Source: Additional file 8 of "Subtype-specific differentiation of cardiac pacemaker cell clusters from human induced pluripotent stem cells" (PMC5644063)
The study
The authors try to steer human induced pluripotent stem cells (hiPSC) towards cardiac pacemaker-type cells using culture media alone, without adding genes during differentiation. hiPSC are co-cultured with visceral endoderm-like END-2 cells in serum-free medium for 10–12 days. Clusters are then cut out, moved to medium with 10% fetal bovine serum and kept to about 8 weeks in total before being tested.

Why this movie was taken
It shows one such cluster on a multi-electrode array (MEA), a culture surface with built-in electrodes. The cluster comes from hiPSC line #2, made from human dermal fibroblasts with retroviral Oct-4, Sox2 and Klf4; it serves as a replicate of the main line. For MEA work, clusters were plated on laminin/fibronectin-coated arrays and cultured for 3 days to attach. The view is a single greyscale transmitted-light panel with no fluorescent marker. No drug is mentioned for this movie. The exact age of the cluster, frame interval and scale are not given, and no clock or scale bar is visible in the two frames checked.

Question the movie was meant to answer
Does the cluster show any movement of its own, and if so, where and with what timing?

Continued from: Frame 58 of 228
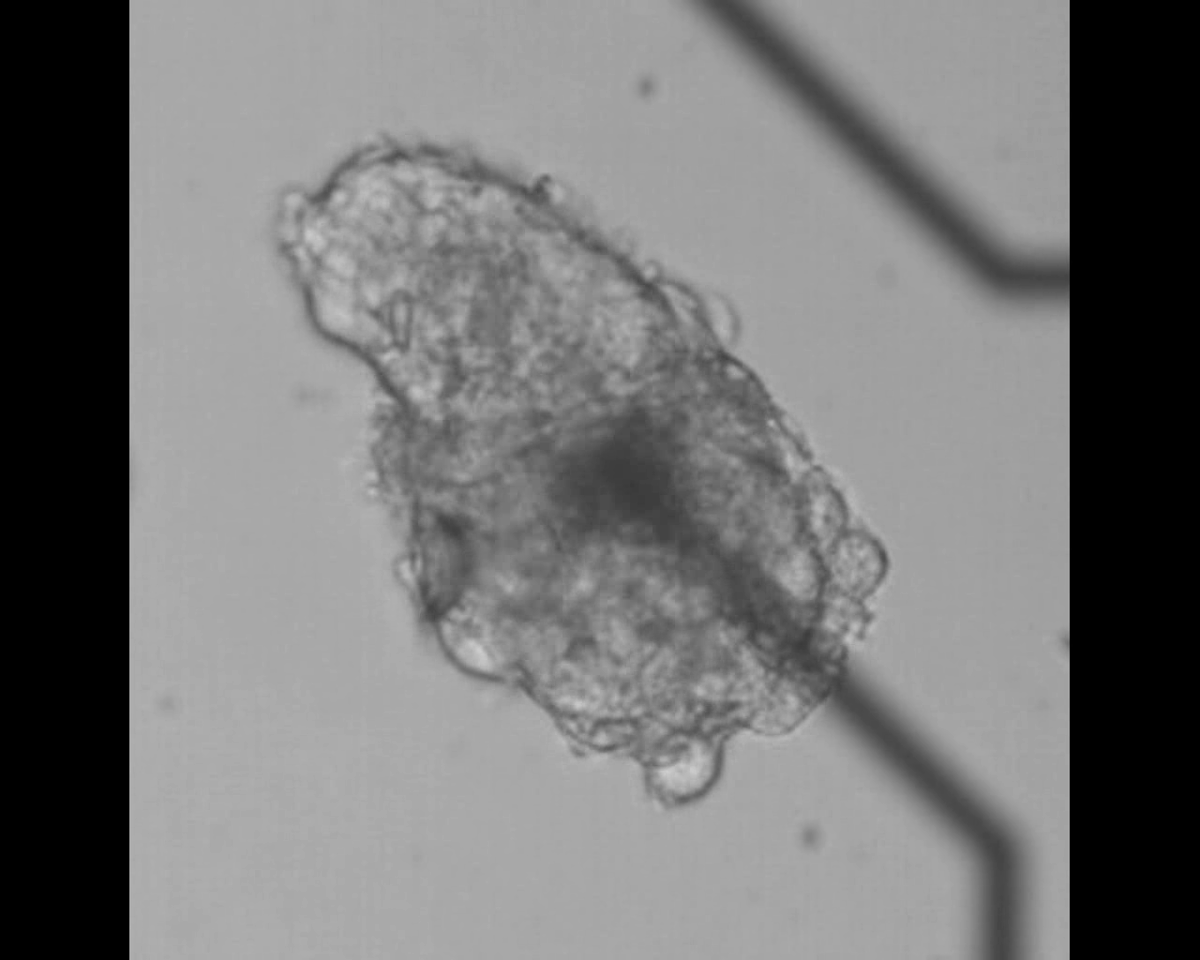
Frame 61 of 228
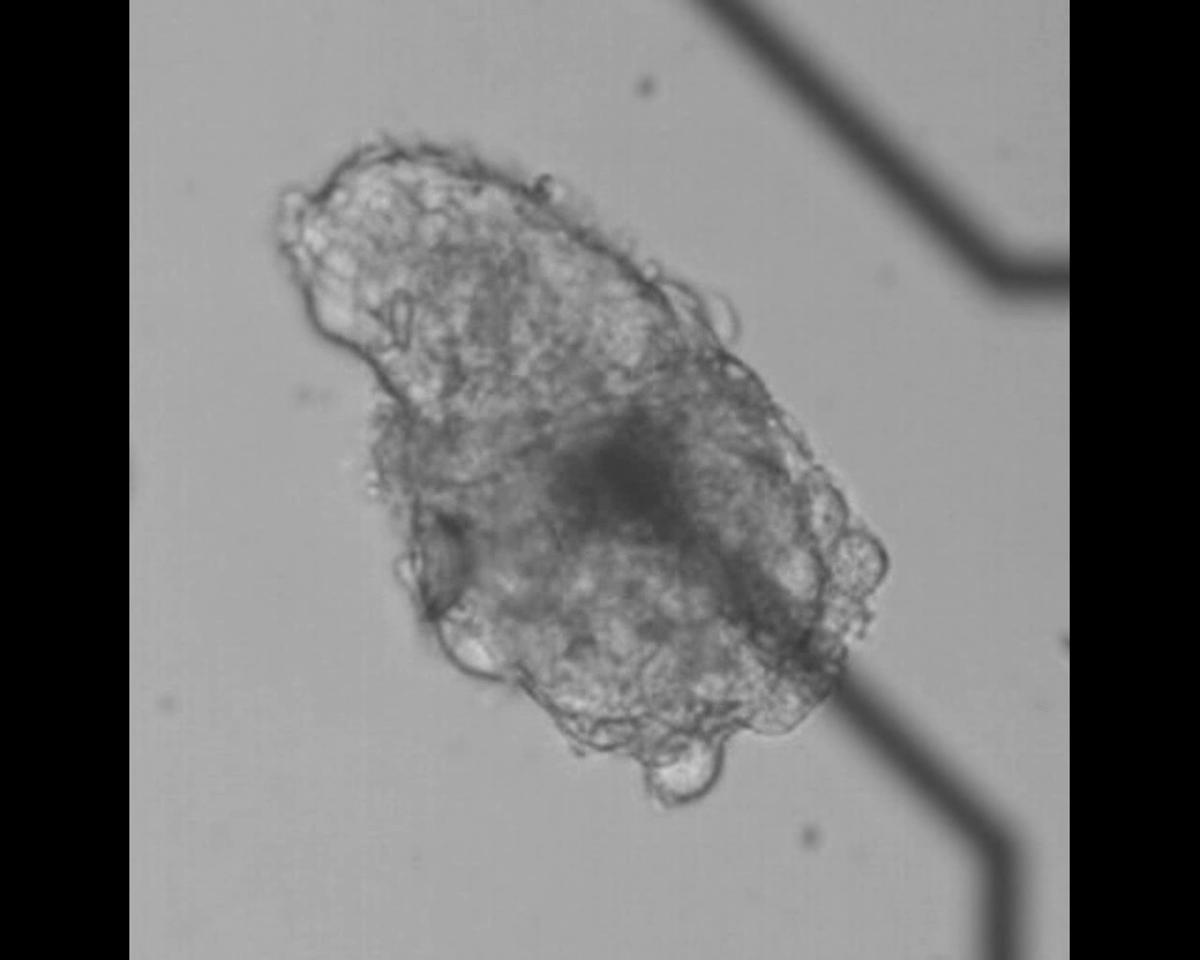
The cluster rests between beats. From frame 58 to 61, the vesicles at the free end of the larger lobe, the smaller lobe's flanks and the slit-like gap between its cells all hold their positions, apart from the last faint trace of recoil. Relaxation was therefore essentially complete by 58, and the short, wide outline is a stable resting shape set by tissue elasticity and attachment. The crease across the waist also persists, which fits its being part of that shape.

Mechanical quiet does not mean electrical silence: pacemaker-type cells, if present, could be depolarising through the funny current and calcium cycling without activating sarcomeres. That is inference, since transmitted light shows only movement. The last beat began at 53–54, so 7–8 frames without a new one are expected in a cycle of about 10–11 frames. This pause is not evidence of a missed beat.

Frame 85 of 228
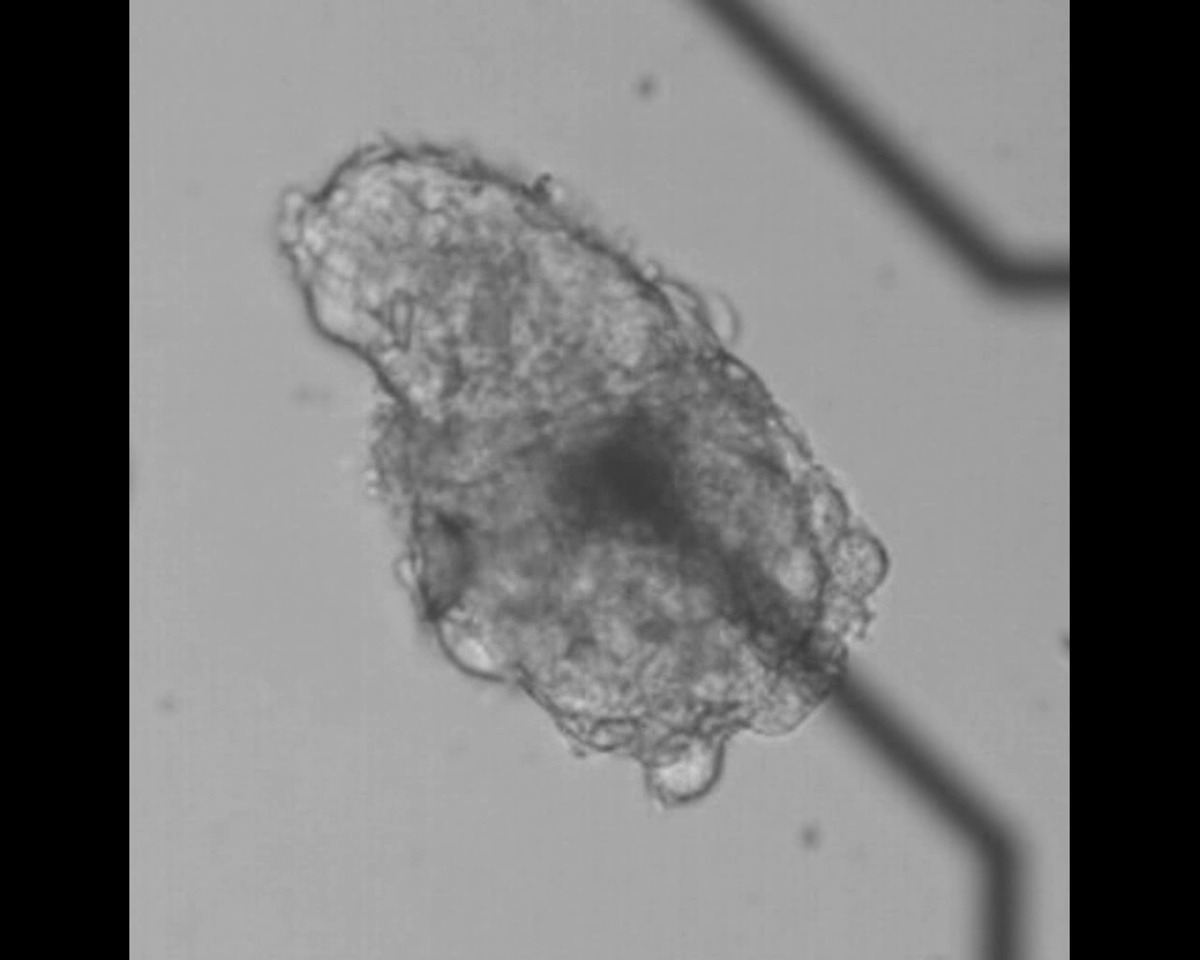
The cluster beats twice in this interval and returns to rest each time. The first beat begins at 63–64, peaks at 65 and has recoiled by 68. The second is just starting at 74 and full by 75–76, as tissue inside the larger lobe shifts and its free-end vesicles are pushed outward. It is about halfway back at 77, and the short, wide outline holds from about 79 through 85, closely matching frame 61. The close match suggests elastic recoil and firm attachment, without lasting deformation.

Tissue beside the electrode shifts at least as far as the free edge, so the deformation extends well into the larger lobe. Those cells could be contracting themselves or be carried by neighbours at the waist, and the initiating site remains unresolved.

The onsets at 53–54, 63–64 and 73–74 are each about 10 frames apart, so the drive has not skipped a beat. The current pause is ordinary rest and gives no sign of arrest.

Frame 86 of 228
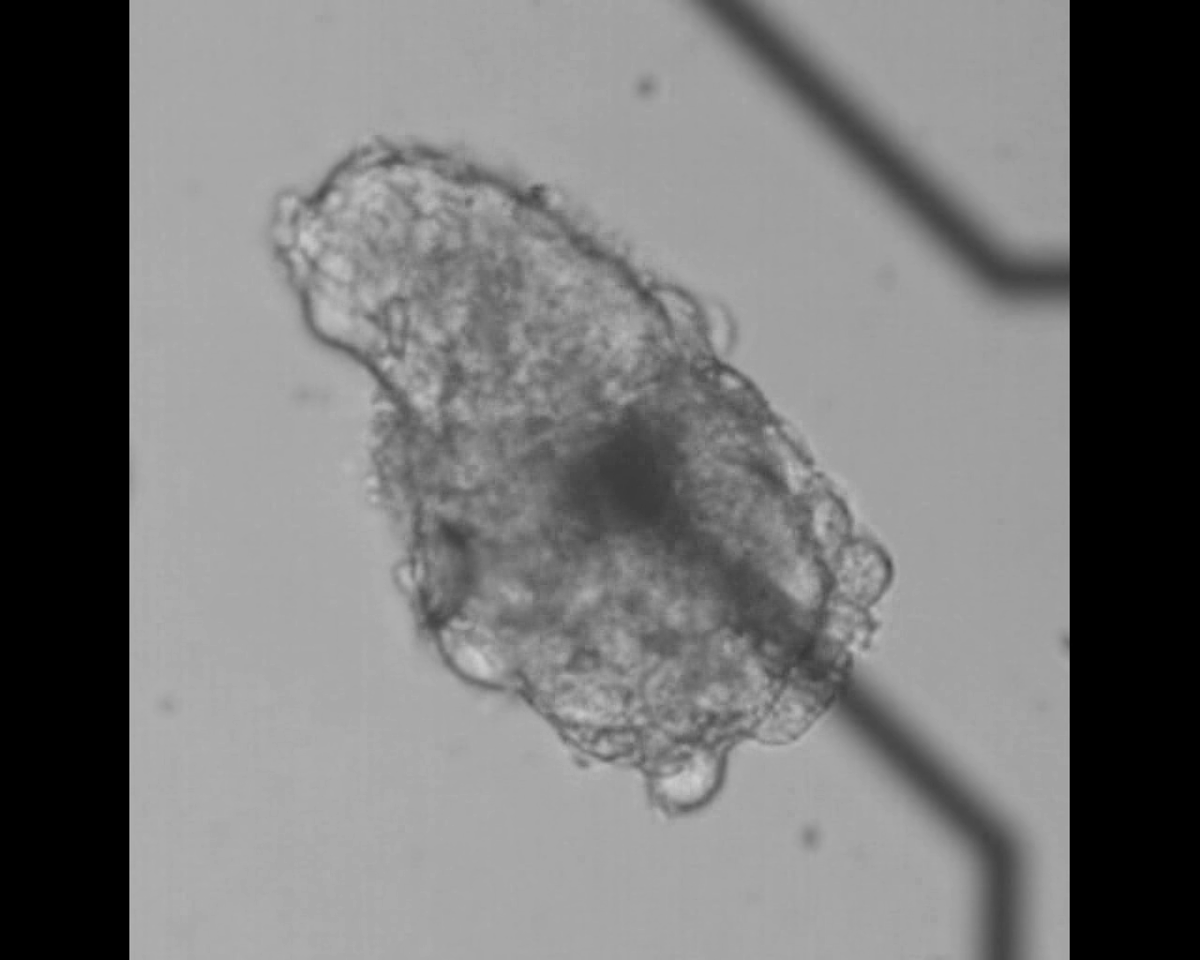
The cluster starts another beat: after holding its resting shape, its contractile cells probably shorten together within one frame step, driving the larger lobe lengthwise. The vesicle-bearing flank draws inward near the waist, and the smaller lobe with its tip swings sideways toward its notched side. At the opposite end, the free-end vesicles are pushed away from the waist, and tissue inside the larger lobe shifts the same way past the fixed electrode.

Parts of the waist crease fade as the cluster lengthens, which fits the frame 58 idea that resting tissue buckles there and is pulled flatter during contraction, although a change in depth remains as likely. Almost the whole larger lobe moves together and strains by only about 1%, so it is displaced more than it is deformed.

This onset comes about 11 frames after the one at 73–74, close to the earlier interval. That fits a fairly regular pacemaker drive, but its initiating site remains unresolved.

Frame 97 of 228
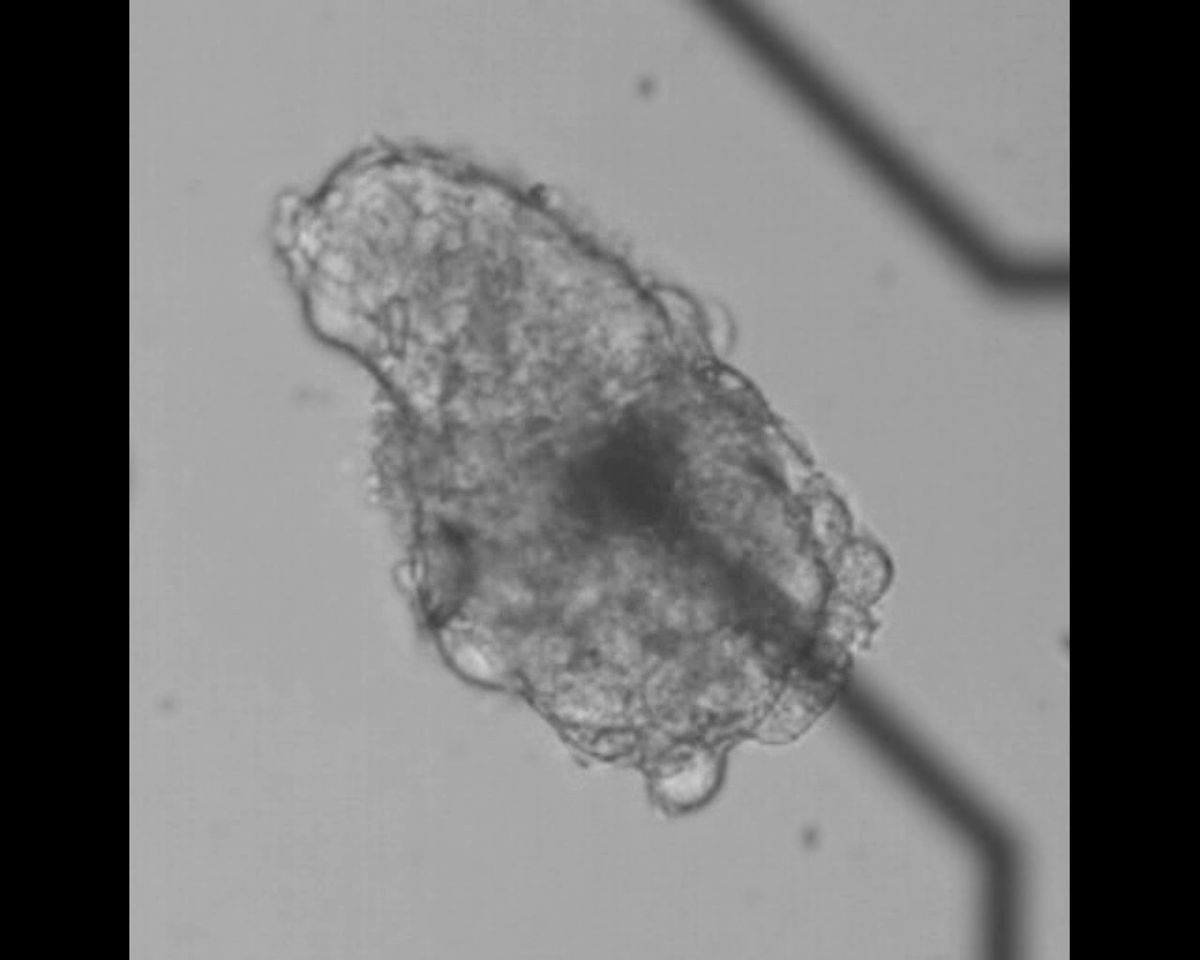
The cluster completes one full cycle here, relaxing from the beat at frame 86, resting, and contracting again by 97. By frame 88 the free-end vesicles have drawn most of the way back toward the waist, and they hold their resting position from about 90 through 95 while the waist crease stays visible. At 96 the vesicles are already moving outward, and by 97 they are fully displaced, the tissue around the electrode has shifted the same way, and part of the crease fades once more. Its repeated fading could reflect flattening of a waist fold during contraction or tissue moving through focus.

The new onset, between 95 and 96, comes about 10 frames after the last, after an interval of about 11. This fits one dominant pacemaker source, with coupled cells following it, but motion cannot show whether the funny current or calcium cycling sets the pace.

The outlines at 86 and 97 nearly match, so each beat probably engages a similar set of contractile cells. Both lobes begin to move within the same step, leaving the initiating site unresolved.

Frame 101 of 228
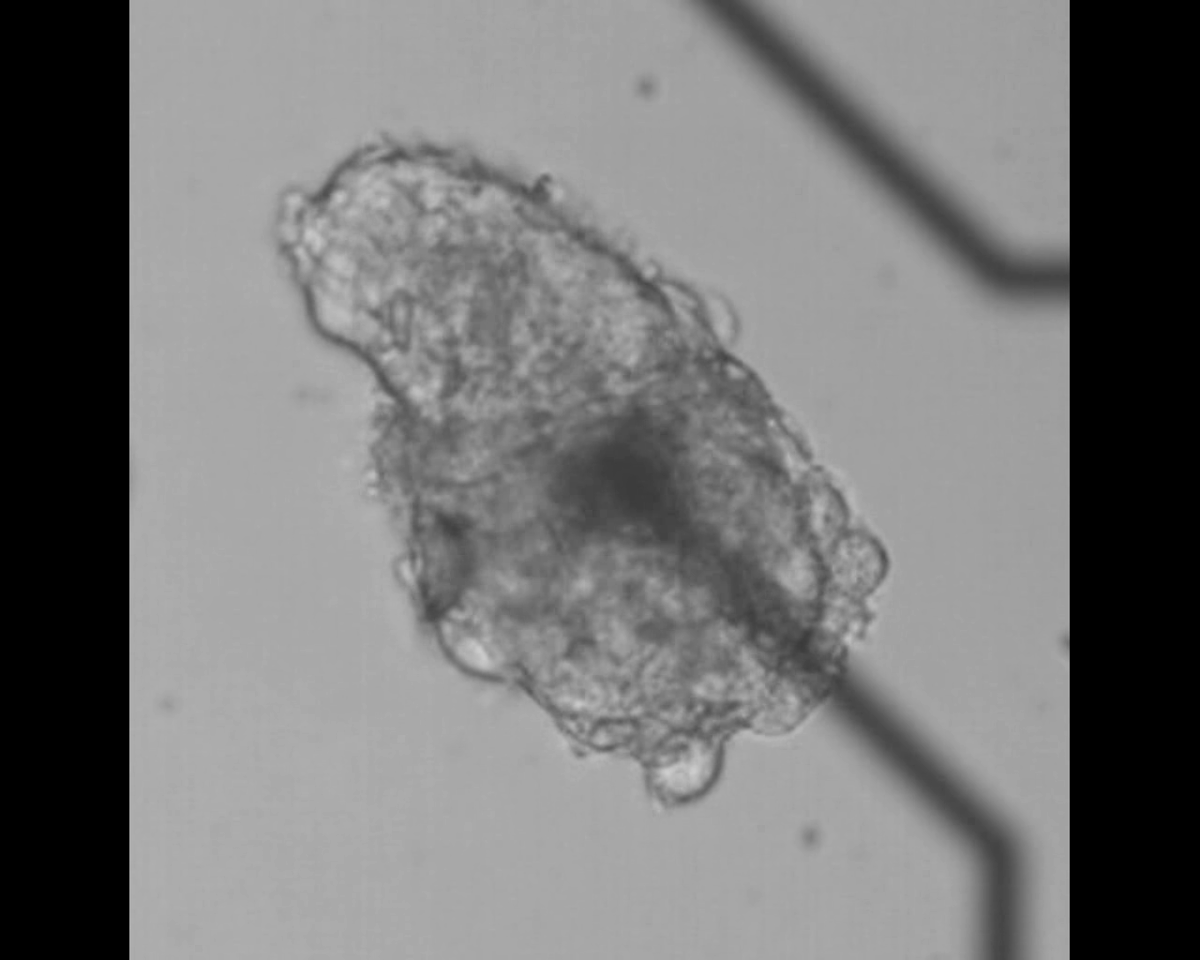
The cluster relaxes from the beat that began at 95–96, probably as SERCA and the sodium–calcium exchanger lower cytosolic calcium and the deformed tissue recoils. It still holds nearly its full contracted length at frame 98. The main return comes by 99, when the free-end vesicles and the tissue beside the electrode draw back toward the waist, and little further change follows through 101. The smaller lobe swings back from its notched side and the vesicle-bearing flank moves outward at the waist, so both lobes recover within the same steps.

The contracted shape therefore lasts only about three frames of a roughly 11-frame cycle, leaving most of the cycle for rest, when pacemaker-type cells, if present, could be depolarising unseen.

The waist crease becomes clearer as the tissue shortens, again compatible with folding there at rest. The cluster recovers its earlier resting outline, with no sign of sustained contracture.

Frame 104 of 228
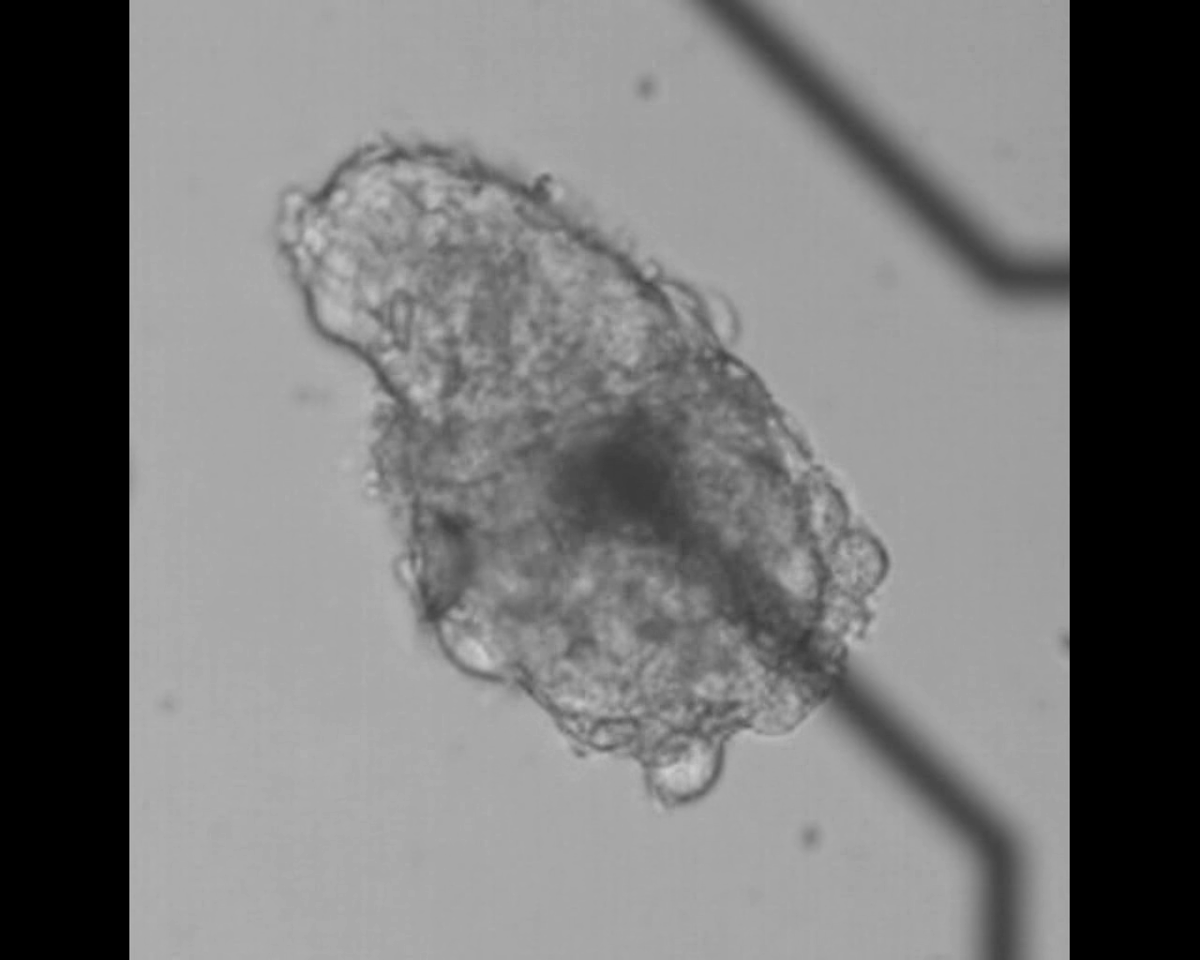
The cluster rests between beats, with its contractile cells mechanically quiet. From frame 101 to 104, the free-end vesicles, the waist crease, the smaller lobe's slit-like gap and the tissue around the electrode all keep their positions, with no movement beyond flicker. Relaxation was therefore essentially finished by 101, and neither lobe shows a late, separate contraction that would suggest a second, uncoupled group of beating cells.

Any pacemaker-type cells present could be depolarising towards threshold during this pause, but transmitted light cannot show that; the electrode's field-potential recording would mainly reveal when the tissue fires. The last beat began at 95–97, so only 7–9 frames have passed. With recent intervals near 11 frames, this quiet is expected, and the next beat would fall around frames 106–108 if the rhythm holds.

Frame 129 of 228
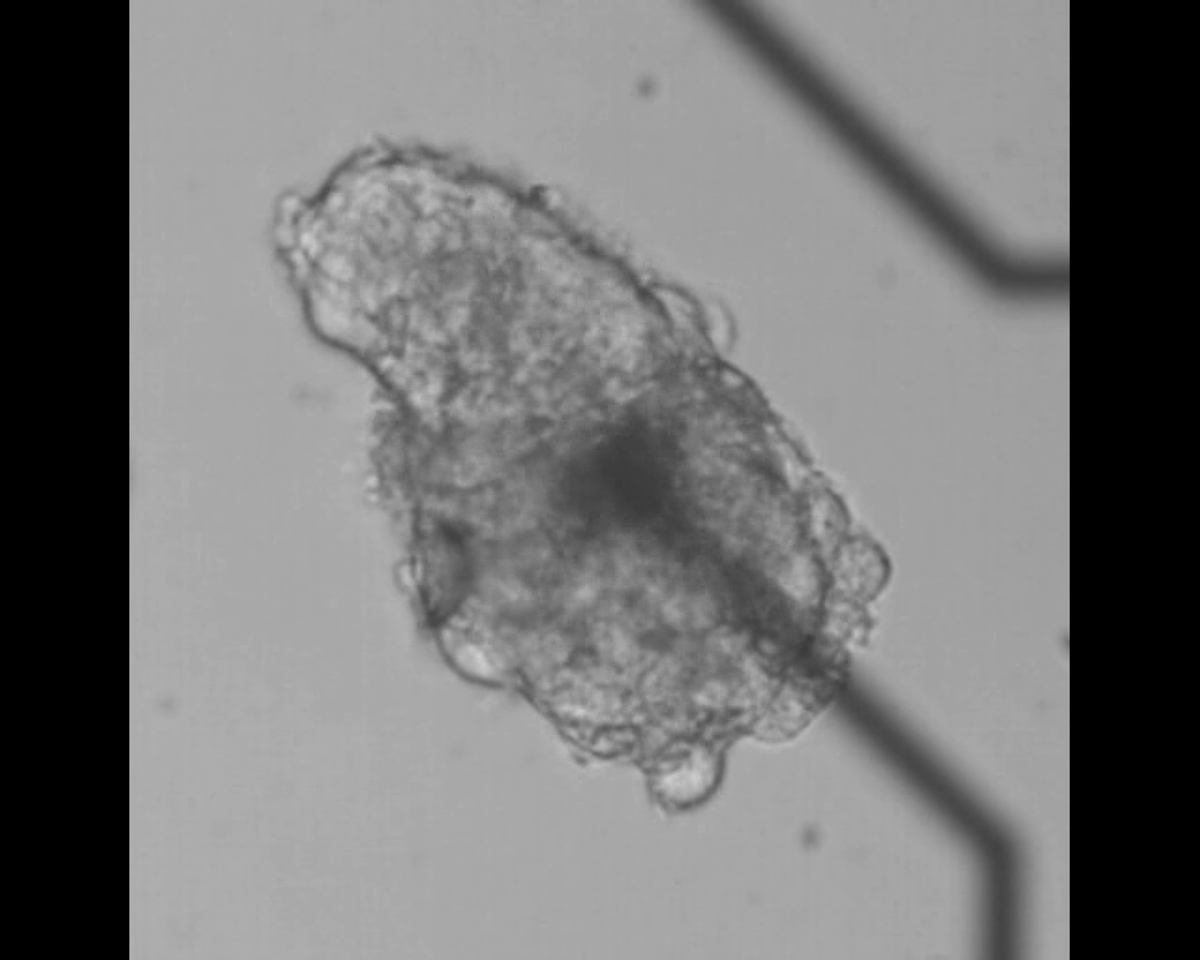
The cluster beats three times in this interval and is still near its contracted shape at frame 129. It lengthens at 106–109, again at 117–119, recoils to rest by 121 and stays there through 127. By 128 it has lengthened once more, and at 129 the free end is already starting back while the smaller lobe is still displaced. In each beat the vesicle-bearing flank draws inward at the waist and the smaller lobe swings toward its notched side, while the free-end vesicles and tissue beside the electrode move away from the waist.

The onsets at 95–96, 105–106, 116–117 and 127–128 are 10–11 frames apart, and the beat expected for 106–108 arrives within a frame of that. The rhythm is unchanged, as expected if one pacemaker source keeps driving well-coupled cells. The smaller lobe's slightly longer hold could come from slower calcium removal there or from passive drag on that lobe.

The resting outline at 121–126 still matches frame 104, so repeated beating has caused no visible creep, detachment or sustained contracture.

